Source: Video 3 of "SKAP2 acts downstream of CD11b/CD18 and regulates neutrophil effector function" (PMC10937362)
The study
The authors ask what SKAP2 does in neutrophil functions that depend on the integrin CD11b/CD18. They use NB4 cells, a human promyelocytic leukaemia line matured into neutrophil-like cells with all-trans retinoic acid for 7 days, and knock out genes with CRISPR-Cas9.

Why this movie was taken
It is part of the phagocytosis tests. NB4 SKAP2-knockout neutrophils are mixed with unopsonized zymosan (yeast particles not coated with serum) in a chamber slide and filmed live on a confocal microscope. Green is FITC on the zymosan; the cells carry no stated fluorescent label and appear in the grey image, probably transmitted light. Single panel. A companion movie (Video 2) shows scrambled-guide control cells. The caption gives one image every 12 s for 2 h in total, but the file has 353 frames, about 70 min at that interval, so the exact time span is unsure. There is no printed clock or scale bar. The file was matched to its caption by its number.

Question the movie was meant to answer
How do neutrophils lacking SKAP2 interact with unopsonized zymosan particles over time, and do they take them up?

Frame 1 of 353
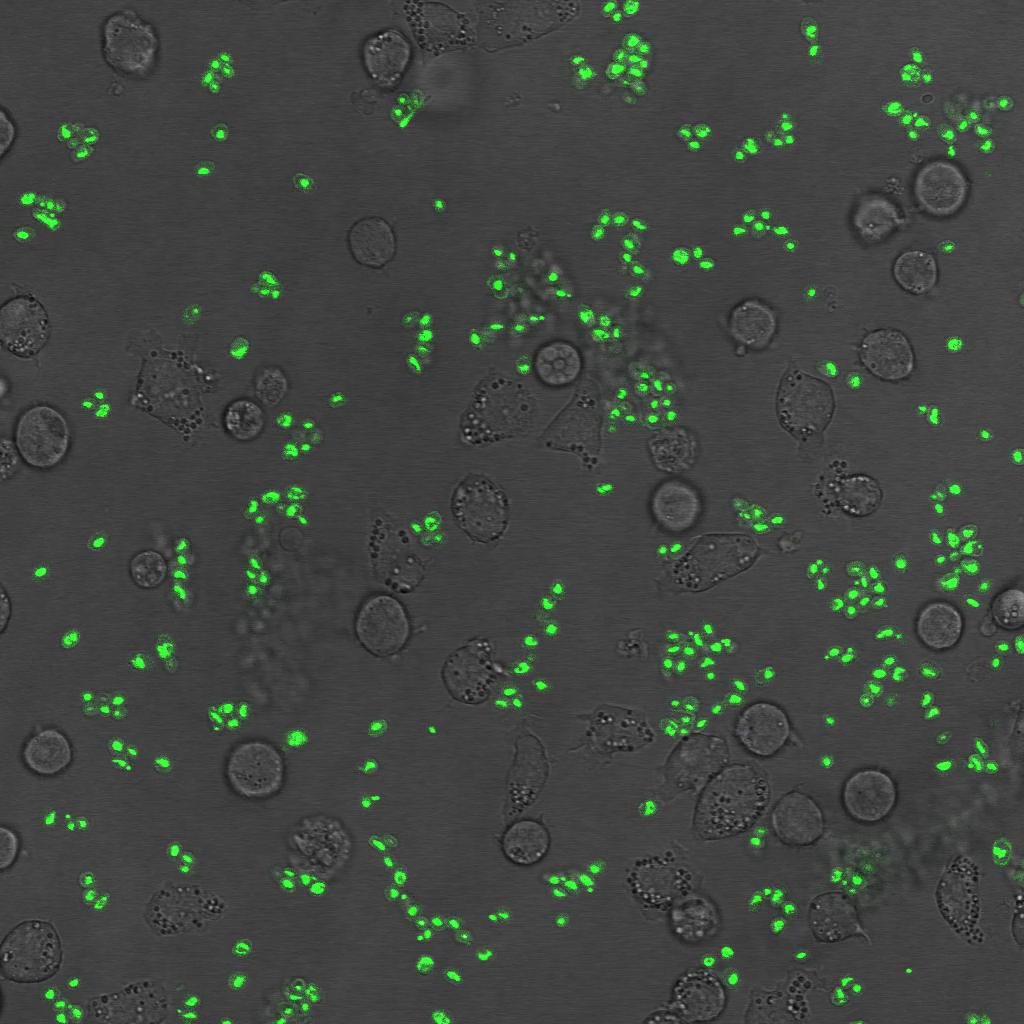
These are NB4 promyelocytes matured with retinoic acid into neutrophil-like cells, lacking SKAP2 and now sharing a chamber with FITC-zymosan. Because the yeast particles carry no serum complement or antibody, a cell must recognise their β-glucan directly, mainly through CD11b/CD18 and Dectin-1 (PMC3740326). Normally, engagement triggers Src-family and Syk kinase signalling, and actin pushes a membrane cup around the particle until it seals into a phagosome. From other work, SKAP2 acts with talin-1 to raise integrin affinity and also engages the actin machinery (PMC10603853), so the knockout tests whether binding, engulfment or both need it.

The population is mixed at the start: many cells are round and smooth, while others are flattened, elongated or drawn into tails, so the capacity to adhere and spread is not wholly lost. Many spread cells hold small dark vesicles without FITC, probably lipid droplets or vacuoles. Most zymosan lies between cells, singly or in clumps; a few particles touch cell margins, but I see no clear cup or internalised particle. Contact in one plane does not prove firm binding. FITC dims if a phagosome turns acid, although human neutrophil phagosomes are usually alkaline (PMC4401748), so uptake must be judged by following particles over time.

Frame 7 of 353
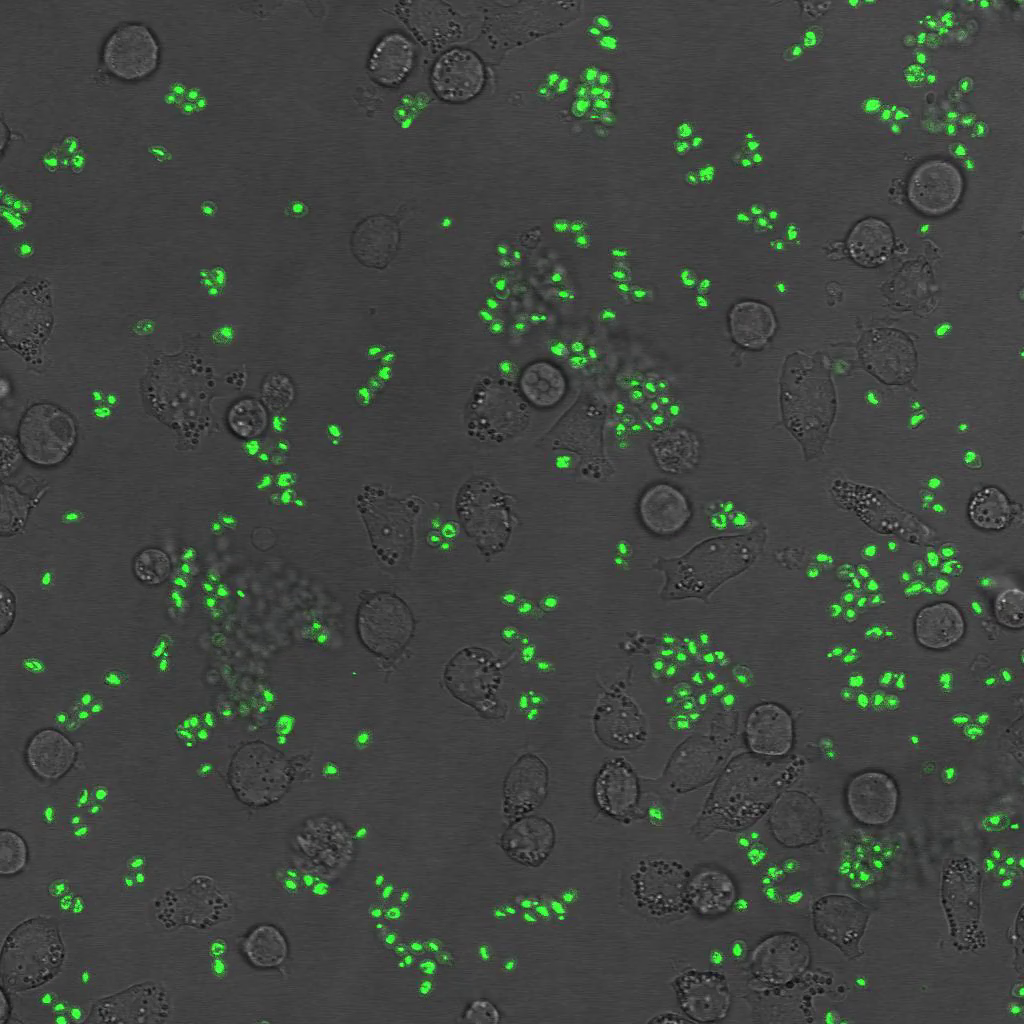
The knockout cells are still settling onto the glass and beginning to spread, so part of the round-versus-flat mixture I described reflects how recently each cell landed. Over roughly 72 s, if the interval is 12 s, several cells descend from suspension as blurs and sharpen into round cells, one beside the vesicle-rich cells at the top. Others already down flatten: a round cell near the right edge becomes thin and ruffled, and one at lower left loses its smooth outline and extends a protrusion. Actin-driven spreading therefore starts within about a minute without SKAP2, probably using remaining integrin activity or other adhesion receptors.

Most zymosan drifts, often as intact clumps, and so is not held by cells. Two clumps, beside a granular cell at lower left and a round cell at the top, stay put while neighbouring particles move, which suggests tethering to the cell or the glass. I see no convincing engulfment.

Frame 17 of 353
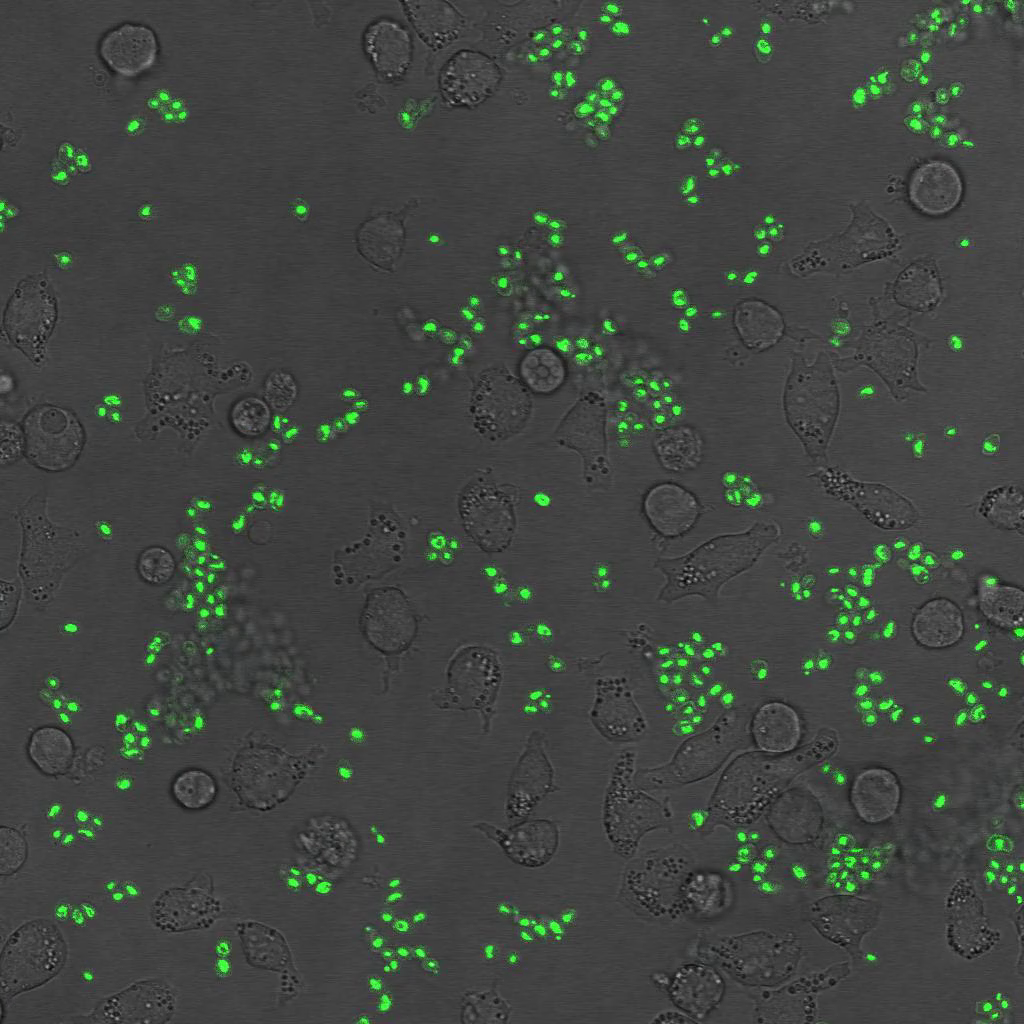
The knockout cells are moving from simple spreading to polarised, amoeboid shape change, so losing SKAP2 has not disabled the actin–myosin machinery. Over about 2 min at the stated interval, a round cell at lower left flattens and draws out a tail, a ruffled cell at upper right lengthens, and others develop narrow rear extensions, probably uropods pulled in by myosin II. A newly landed cell nearby stays round.

This motility is not yet turned against the yeast. A vesicle-rich cell near the centre changes outline repeatedly within a cell's breadth of a stationary zymosan rosette, yet neither it nor its neighbour wraps the particles. The clump near the top cell also holds its place while that cell flattens, which favours attachment to glass or debris over tethering by the cell. Other clumps drift and gather beside a round cell that makes no visible cup, probably passive aggregation. Whether recognition or adhesion limits uptake needs the control for comparison.

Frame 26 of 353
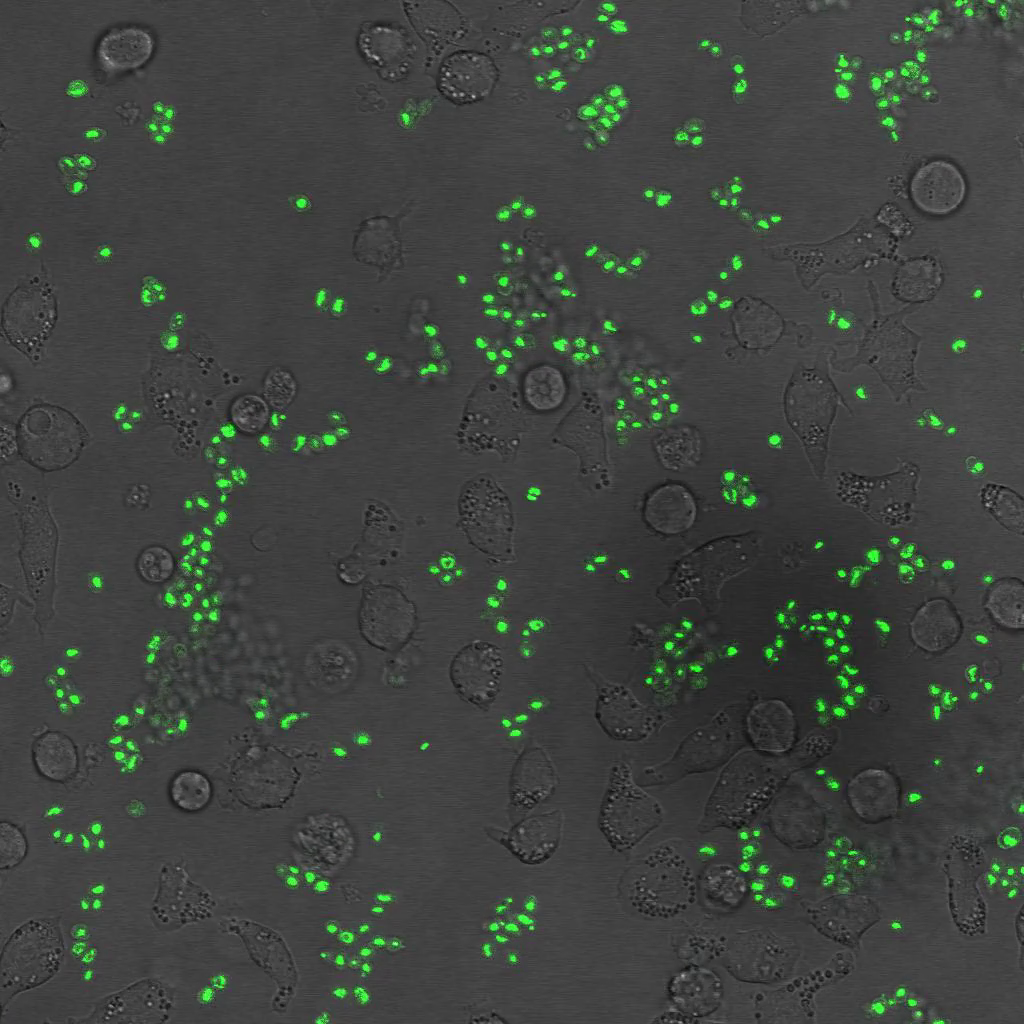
The SKAP2-knockout cells keep cycling through protrusion and retraction, so actin assembly and myosin contraction still turn over within about 2 min at the stated interval. A spread cell right of centre pushes out a side lobe and withdraws it. Two cells near the centre shorten their tails, probably as myosin II pulls in the rear, and the vesicle-rich cell beside the central round cell spreads until its edge reaches the zymosan. At lower left, another cell is still settling from suspension.

Contact is becoming more frequent without becoming uptake. Yeast particles link into a chain that reaches a round cell on the left, and other clumps merge into an arc on the right, yet I see no cup closing around any of them. The rosette near the centre remains in place and unwrapped. Particle drift and stickiness probably bring about much of this contact. The sudden darkening at lower right is a transmitted-light shadow, not a cell response.

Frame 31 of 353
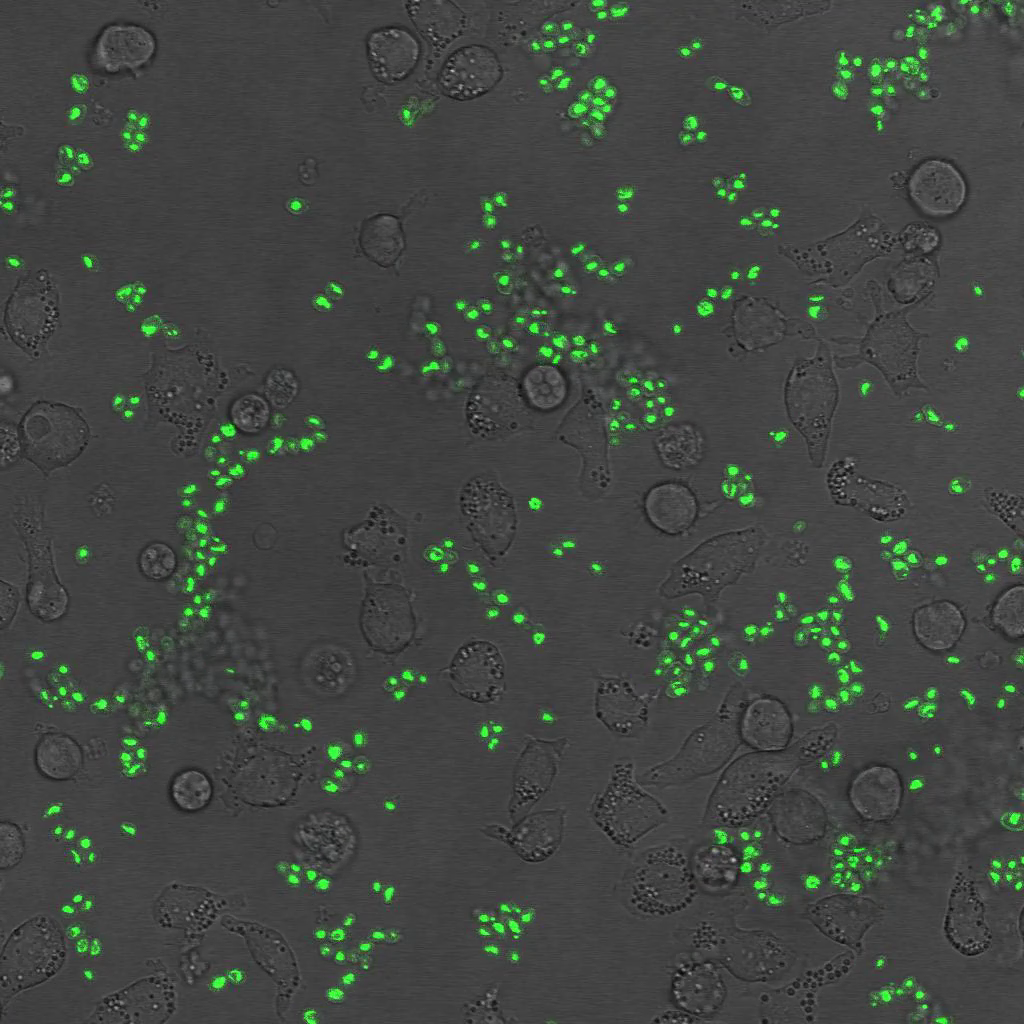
The knockout cells are redistributing their bodies along a front–back axis, so polarity and contraction still work over about a minute at the stated interval. The vesicle-rich cell right of centre narrows from a broad, lobed sheet into an elongated form, with its vesicles packed at one end. At the left edge, a long thin cell gathers its body into a rounded bulge at one end, leaving a thin strand behind, as expected if actomyosin contraction drives cytoplasm along the cell. The ruffled cell above centre becomes rounder.

The round cell right of centre appears to extend a thin protrusion toward a nearby zymosan clump. This could be early probing, but no membrane surrounds the particles. Elsewhere, the yeast arc branches and joins a neighbouring clump away from cells, consistent with passive aggregation. The central rosette shifts slightly and becomes the end of a drifting chain, so it was less firmly fixed than I suggested. I still see no clear engulfment.

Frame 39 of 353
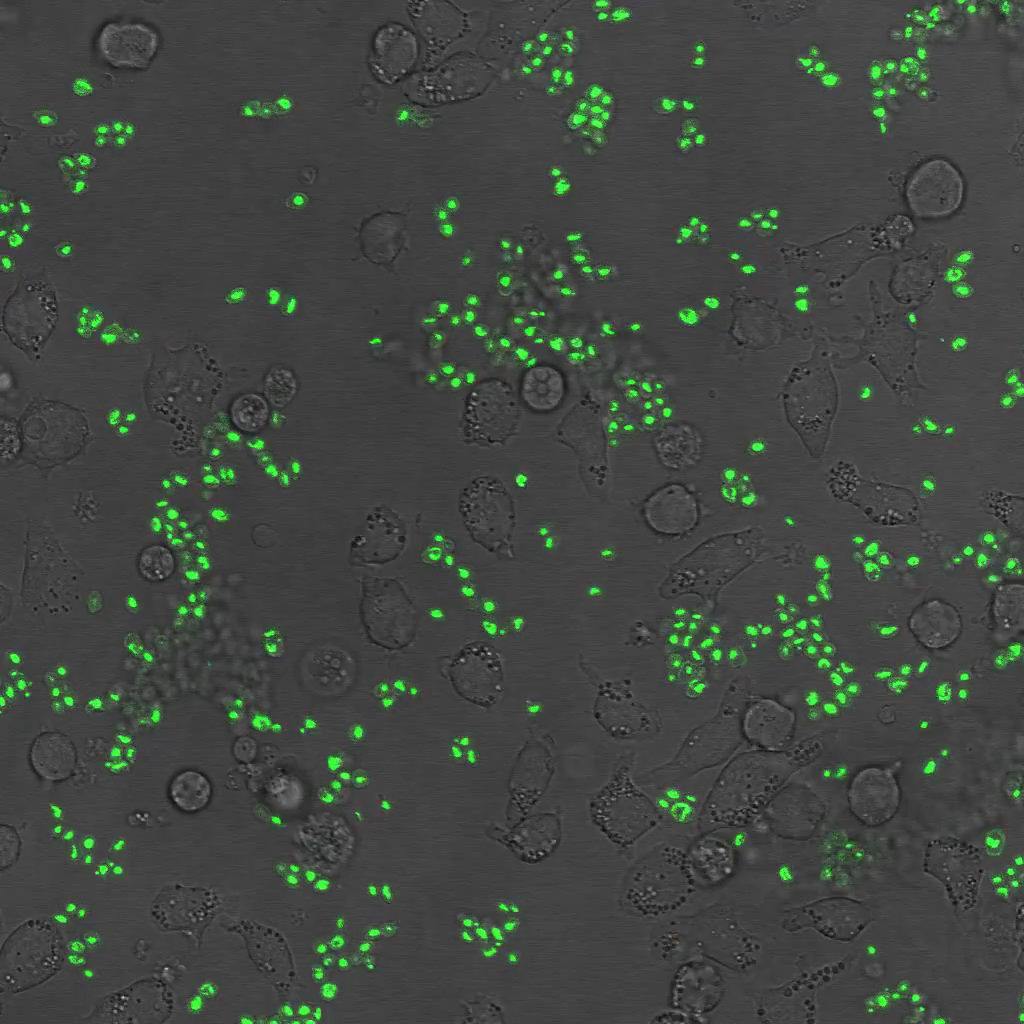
The knockout cells keep remodelling in both directions, and one abruptly loses its spread form. Over about 96 s at the stated interval, a broad, vesicle-fringed cell at lower left pulls in its margin and, in the last 36 s or so, breaks into rounded spheres and vesicle-filled fragments. Sudden contraction against weak adhesion could do this, as could the blebbing of a dying cell. Meanwhile, the left-edge cell that had bulged at one end flattens into a broad sheet, a round cell at the top lengthens, and a vesicle-rich cell right of centre draws out a thin tail.

Contact with yeast is weak and reversible. A row of zymosan beside the granular cell at lower right breaks up and mostly drifts off, leaving only a few particles near it. Receptors there, if engaged at all, probably formed too few strong bonds to resist drift, fitting poorly activated CD11b/CD18, though particles merely resting nearby would look the same. A neighbouring clump nearly loses FITC and then partly regains it as it blurs, so this is a focus shift and not phagosomal quenching. The possible probe I noted toward the clump right of centre does not develop into a cup. The FITC-negative spheres inside the central round cell could be vacuoles or previously ingested, quenched yeast; I see no uptake itself.

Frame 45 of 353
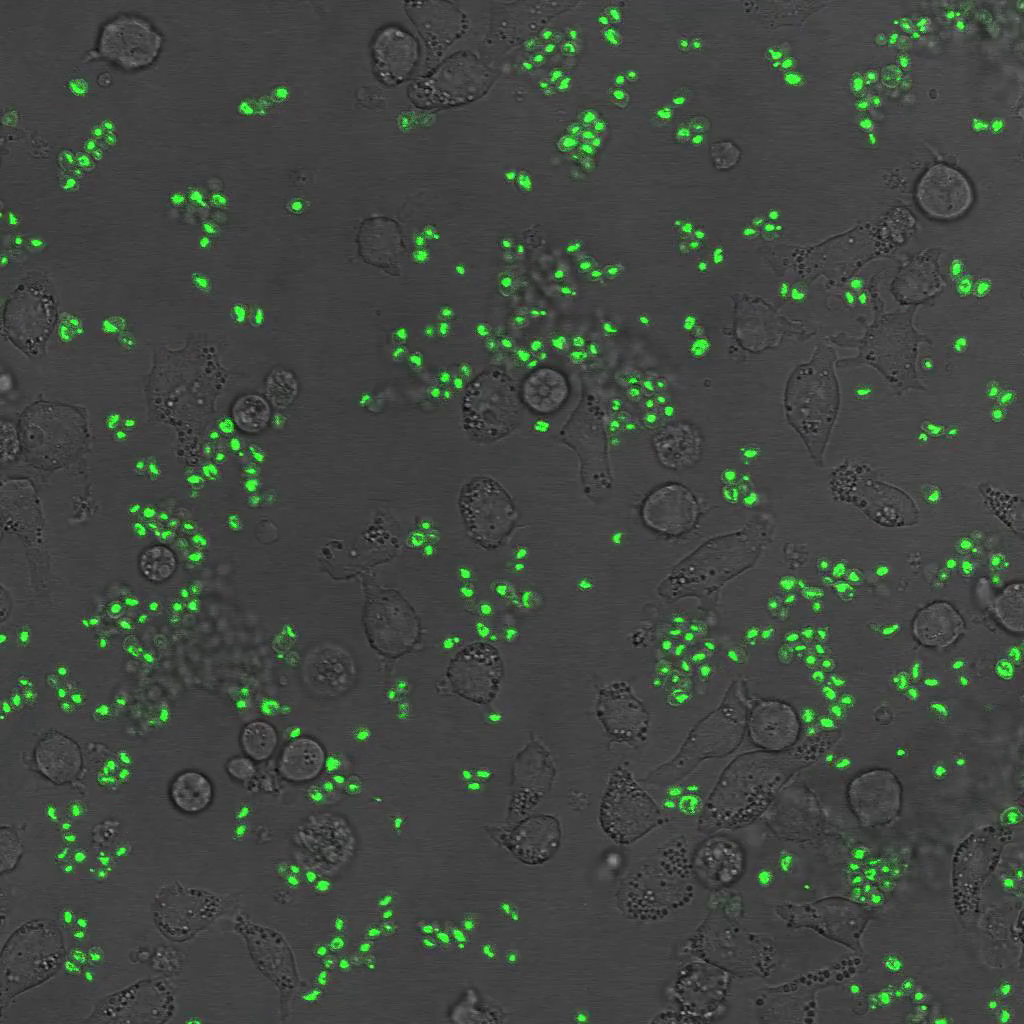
The knockout cells keep turning over protrusions and tails, and some now shift their whole body, so traction and contraction both persist without SKAP2. Over about 72 s at the stated interval, the thin left-edge cell moves its mass toward one end, trailing a narrow rear. A vesicle-rich cell left of centre flattens and sends a broad lobe sideways while its vesicles stay on the opposite side, and another right of centre pulls in its tail, probably through myosin II.

One small zymosan clump between two vesicle-rich cells at lower right holds its place while the cell beside it narrows to a point near it. This is the best candidate for tethering, though attachment to glass is equally possible, and no cup forms. Elsewhere particles still drift along cell margins. The dim clump at lower right is bright again as it refocuses, supporting my reading that its FITC was never quenched in a phagosome.

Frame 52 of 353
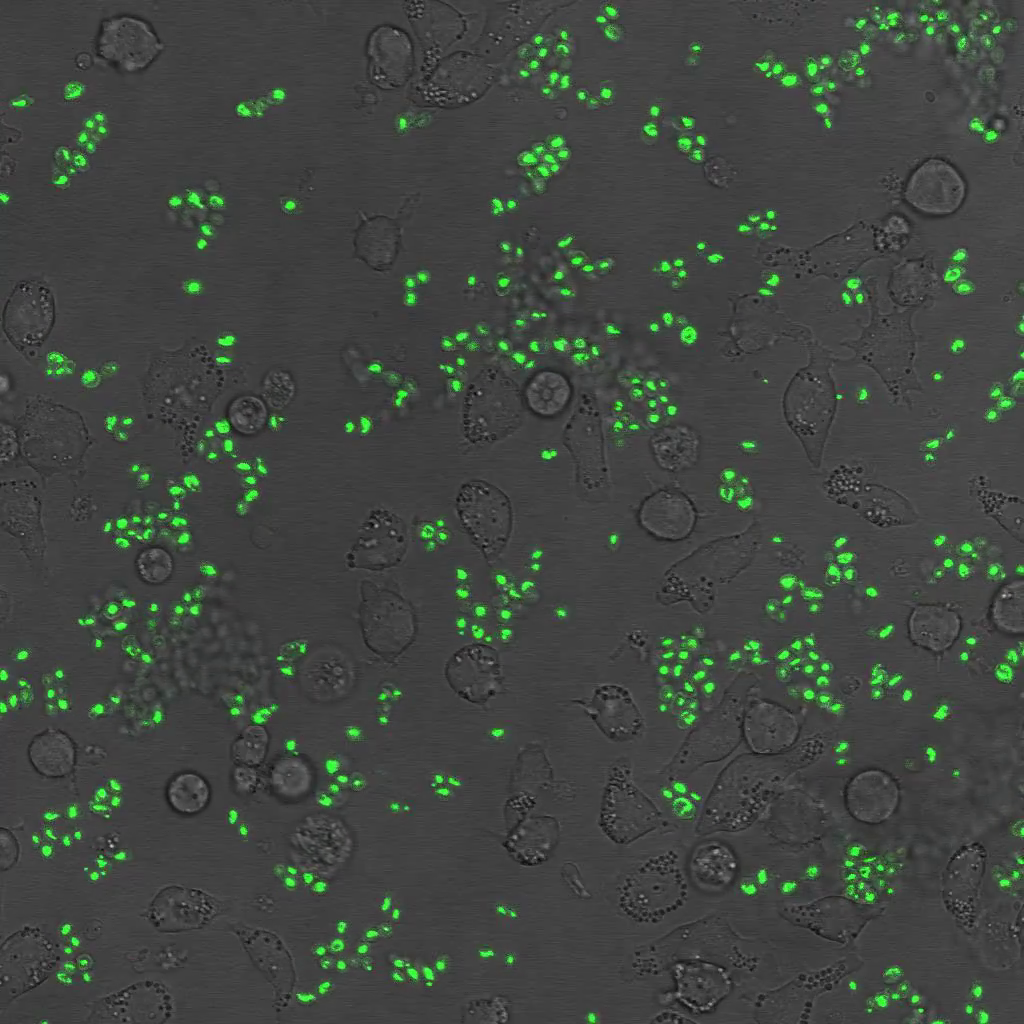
The knockout cells are alternating spreading with contraction, and this cycle runs without being redirected by nearby yeast. Over about 84 s at the stated interval, the vesicle-rich cell left of centre withdraws the broad lobe described earlier and gathers into a compact oval, probably through myosin II contraction. It does so beside the central rosette but does not wrap it. The cell below it also shortens its narrow extension, whereas a small cell above centre grows thin projections and an oval cell near the centre draws out a tail.

A small zymosan pair just beneath the round cell with internal spheres moves gradually away, so that contact, if real, was not held. Loss of such contacts fits weak CD11b/CD18 bonds, but particles passing close by without binding would look the same. The yeast arc at right gathers into a tighter cluster, again probably by passive aggregation. The candidate tethered clump at lower right remains in place without a visible cup, and I see no clear uptake.

